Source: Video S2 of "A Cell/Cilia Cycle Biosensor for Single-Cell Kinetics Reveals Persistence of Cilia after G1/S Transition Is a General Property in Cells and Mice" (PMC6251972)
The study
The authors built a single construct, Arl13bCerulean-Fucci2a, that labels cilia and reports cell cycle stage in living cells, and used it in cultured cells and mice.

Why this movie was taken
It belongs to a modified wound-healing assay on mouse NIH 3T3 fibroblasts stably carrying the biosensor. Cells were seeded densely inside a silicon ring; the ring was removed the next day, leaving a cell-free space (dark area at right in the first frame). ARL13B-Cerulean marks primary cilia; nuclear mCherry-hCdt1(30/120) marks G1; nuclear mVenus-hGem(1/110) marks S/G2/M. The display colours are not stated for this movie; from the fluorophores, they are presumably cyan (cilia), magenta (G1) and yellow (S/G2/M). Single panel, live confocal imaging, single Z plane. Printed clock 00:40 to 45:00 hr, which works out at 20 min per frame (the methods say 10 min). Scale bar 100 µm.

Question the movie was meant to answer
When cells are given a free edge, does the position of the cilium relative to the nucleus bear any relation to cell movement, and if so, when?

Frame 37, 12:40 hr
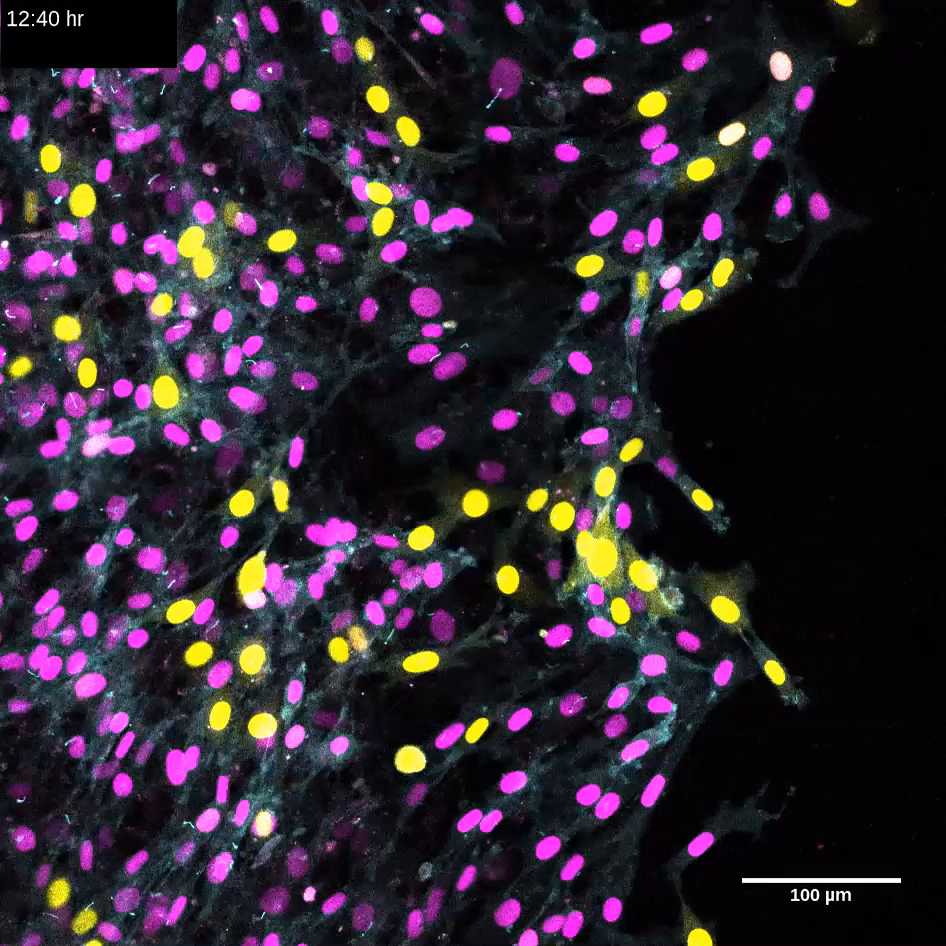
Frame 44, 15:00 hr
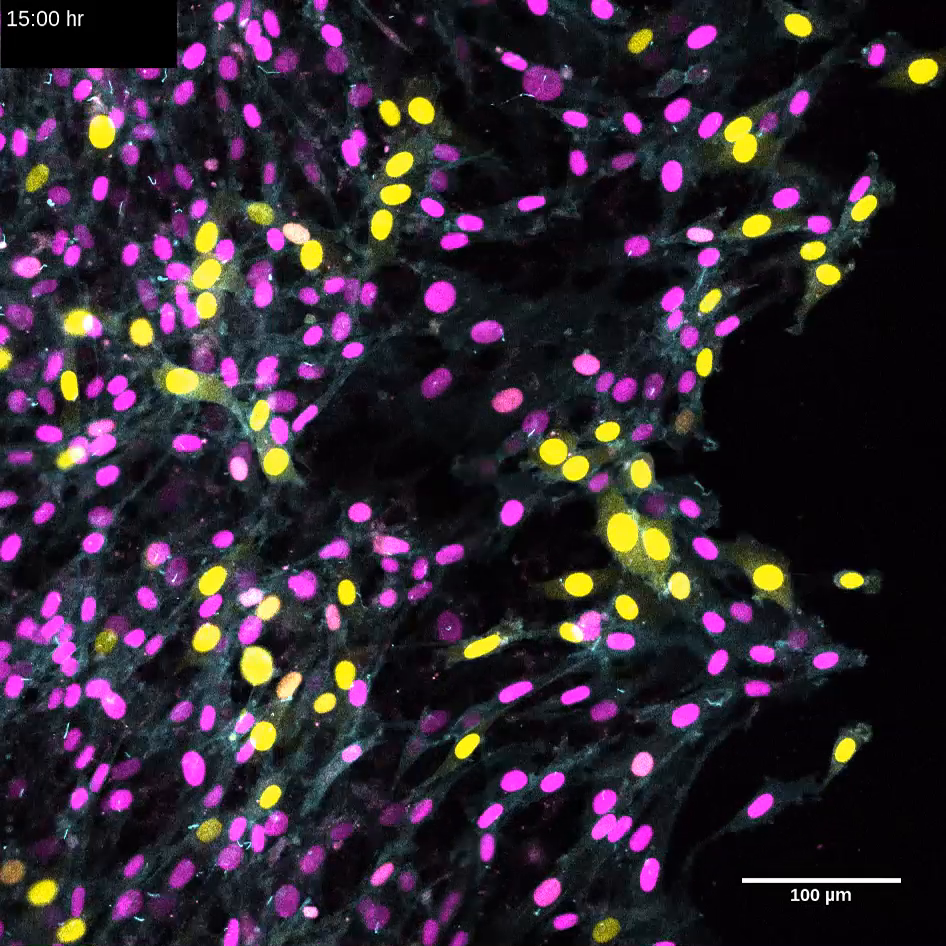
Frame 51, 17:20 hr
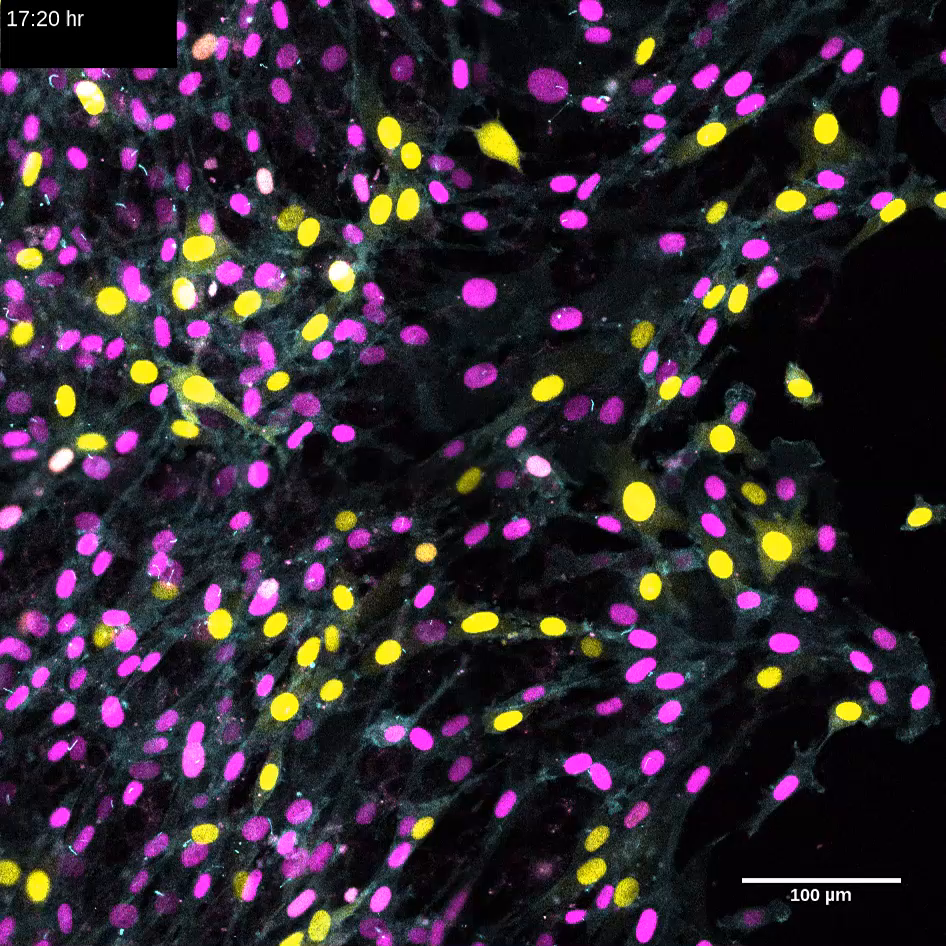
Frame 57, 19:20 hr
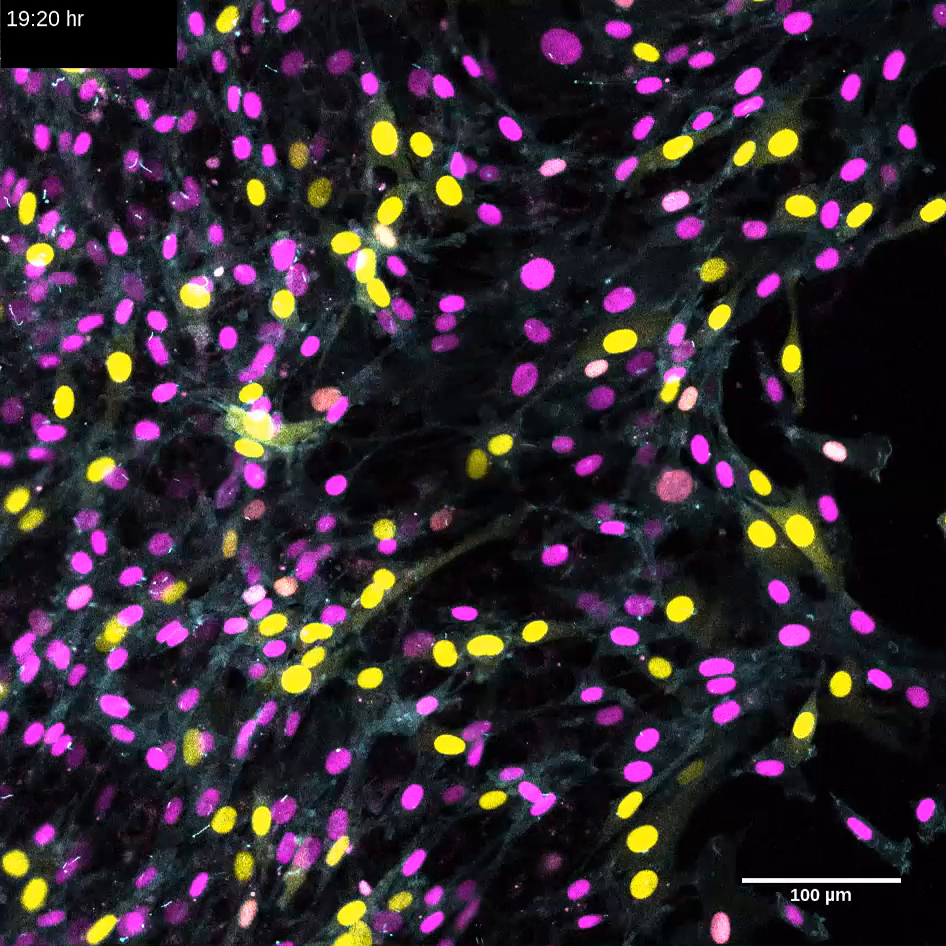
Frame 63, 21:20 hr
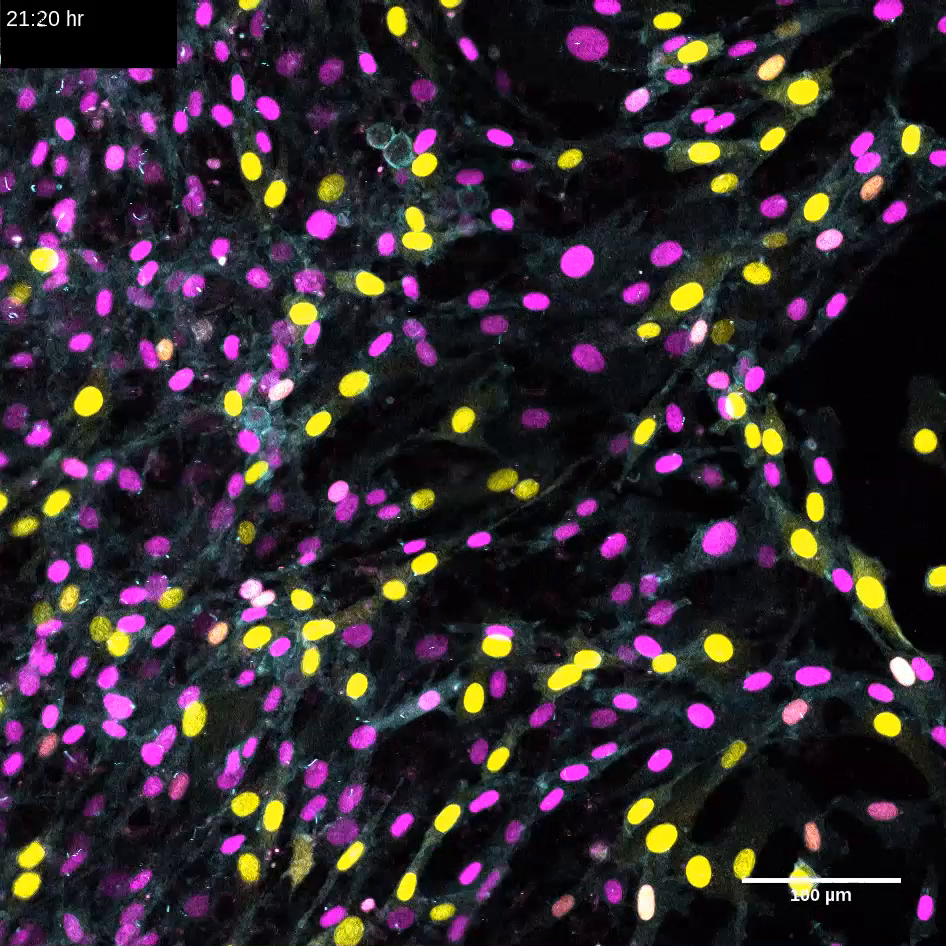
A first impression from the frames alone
A giant hCdt1 cell waits at least 17 h, then enters S phase and divides into two. Seen: across the sheets the giant nuclei of separate notes look like one cell. It is hCdt1-positive from at least 12:00 (probably earlier) to about 29:00, dual-labelled at 29:20-29:40, dim hGem by 31:00, brightening for hours, filled with hGem at 43:40, and replaced by two daughters by 44:40. A second giant farther up is hCdt1-positive through the early movie and switches only at 23:20-25:00. Inference: very large, possibly polyploid, fibroblasts here have a long G1 but are not arrested or senescent, and S/G2/M takes about 15 h. This also suggests a possible later fate for cells that skip mitosis.

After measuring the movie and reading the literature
Giant-nucleus fibroblast waits, replicates, then divides normally
One mouse fibroblast with a nucleus about twice normal area kept its G1 marker for at least 28 hours, then entered DNA replication and split into two, on a timetable no slower than that of many normal-sized neighbours.

No DNA was measured and only one giant was seen to divide, so what follows is about single cells.

The giant nucleus is real and is one cell. It can be followed from the first frame, in the dense sheet, through the sparse zone and into the upper stream, with one merged frame on the way. It carries the G1 marker from 00:40, so the wait is longer than the first reader thought: hGem rises from 28:20, the reporters cross near 30:10, the cell is round at 44:00-44:20, and two daughters are present at 44:40. Its nucleus has 1.8-2.7 times the median G1 area; part of this is spreading, but it was already 1.8-1.9 times the median in the crowded sheet.

The wider reading holds only in part. Three of four giants examined, in two movies, went from hCdt1 to hGem; the fourth kept hCdt1 for at least 60 frames. So giants are not all arrested. But waiting is not special to them. About half of ordinary-sized hCdt1-positive nuclei had not switched after 86 frames, and three lasted to at least frame 121. Nor was the giant's S/G2/M unusual: 42 frames, against a median of 43 in 14 ordinary divisions. Giants are too few to exclude a modest effect of size. Crowding is a plausible cause of the wait, untested.

Polyploidy is likely but inferred. Two other cells make a doubling route credible. Giant 3 lost hGem and gained hCdt1 while flat and single in consecutive frames. In mmc2 a large hGem nucleus faded without rounding and one large hCdt1 nucleus rose in its place, frame by frame, turning hGem-positive again about 50 frames later. The first stayed in G1, the second re-entered S, and neither was seen to divide. Giant 1's own origin is before the movie. My automatic search for further skips found none and also missed giant 3, so it gives no rate; one look-alike was overlap.

The source paper uses this movie for cilium angle. Figs 1-3 and keyword searches of text and supplement show nothing on giant cells; Fig 1E shows one sharp G1 DNA peak, so any tetraploid G1 group must be small. Tetraploid NIH 3T3 cells made with cytochalasin are already filmed dividing, mostly in two, and damaged FUCCI cells are known to slip from G2 to G1. What is left is an undrugged example with phase timing. The skipped mitosis with S re-entry in mmc2 is the more interesting thread. Hours rest on the printed clock (20 min a frame; methods say 10).

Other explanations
1. Different nuclei joined: rejected by tracking, with one merged frame (25); 0.02.
2. Diploid but spread flat: for, area rises 739 to 1035 px as it enters open space; against, already 1.8-1.9 times median in the dense sheet; 0.25.
3. Giants specifically slow in G1: against, ordinary nuclei wait as long; few giants and broken tracks leave a modest effect possible; 0.1.
4. Giants senescent: false for the 3 of 4 that enter S; open for giant 3.
5. Clock wrong: methods say 10 min, clock implies 20; hours could halve, frame comparisons would not change.
6. Skips are missed mitoses or overlaps: consecutive frames show no rounding for giant 3 or mmc2. Overlap does mimic a skip in crowded areas: candidate t1728 was a cell filling with hGem above another nucleus. Giant 3 shows a single intact outline through the swap; in mmc2 the signal is nearly absent for about 1 frame (62).

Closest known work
Nearest, PMC3208627 (opened, passages): live imaging of tetraploid NIH 3T3 (normal p53) and MEFs made with cytochalasin B, most dividing bipolarly, 15-18% multipolar in 3T3 controls. Same: large/tetraploid 3T3 cells enter mitosis and divide in two. Differs: drug-made, no reporter phases, no G1 or S/G2/M length.
PMC12316910 (opened): FUCCI RPE1 cells go from G2 to G1 without mitosis after DNA damage and stay arrested to 48 h. Same: reversal as in giant 3. Differs: damage-induced, and arrested, whereas the mmc2 giant re-enters S.
PMC10614354 (opened): polyploid mononucleate cells in an NIH/3T3-derived line, division inferred from fixed cells, time-lapse called for.
PMC554097 (opened): induced tetraploid human fibroblasts, fixed BrdU assays.
PMC3730083, PMC5177773, PMC12871375: abstracts only.
Left as new: undrugged cells with phase timing, n=1 division, n=2 skips, n=1 S re-entry after a skip.

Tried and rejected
First back-track of giant 1 was a neighbour, replaced. First giant 3 tracks jumped and were rejoined by eye. 15 of 29 automatic hGem durations were dropped: swaps, ambiguous tracks or no division, plus giant 1 itself. Second mmc2 candidate: unreliable track. Automatic search for reversals in the main movie: 138 forward switches, 8 reverse candidates; I judged 7 swaps, overlaps or divisions, and the eighth (t1728) proved an overlap. The same search missed giant 3, so it gives no frequency of skipping.

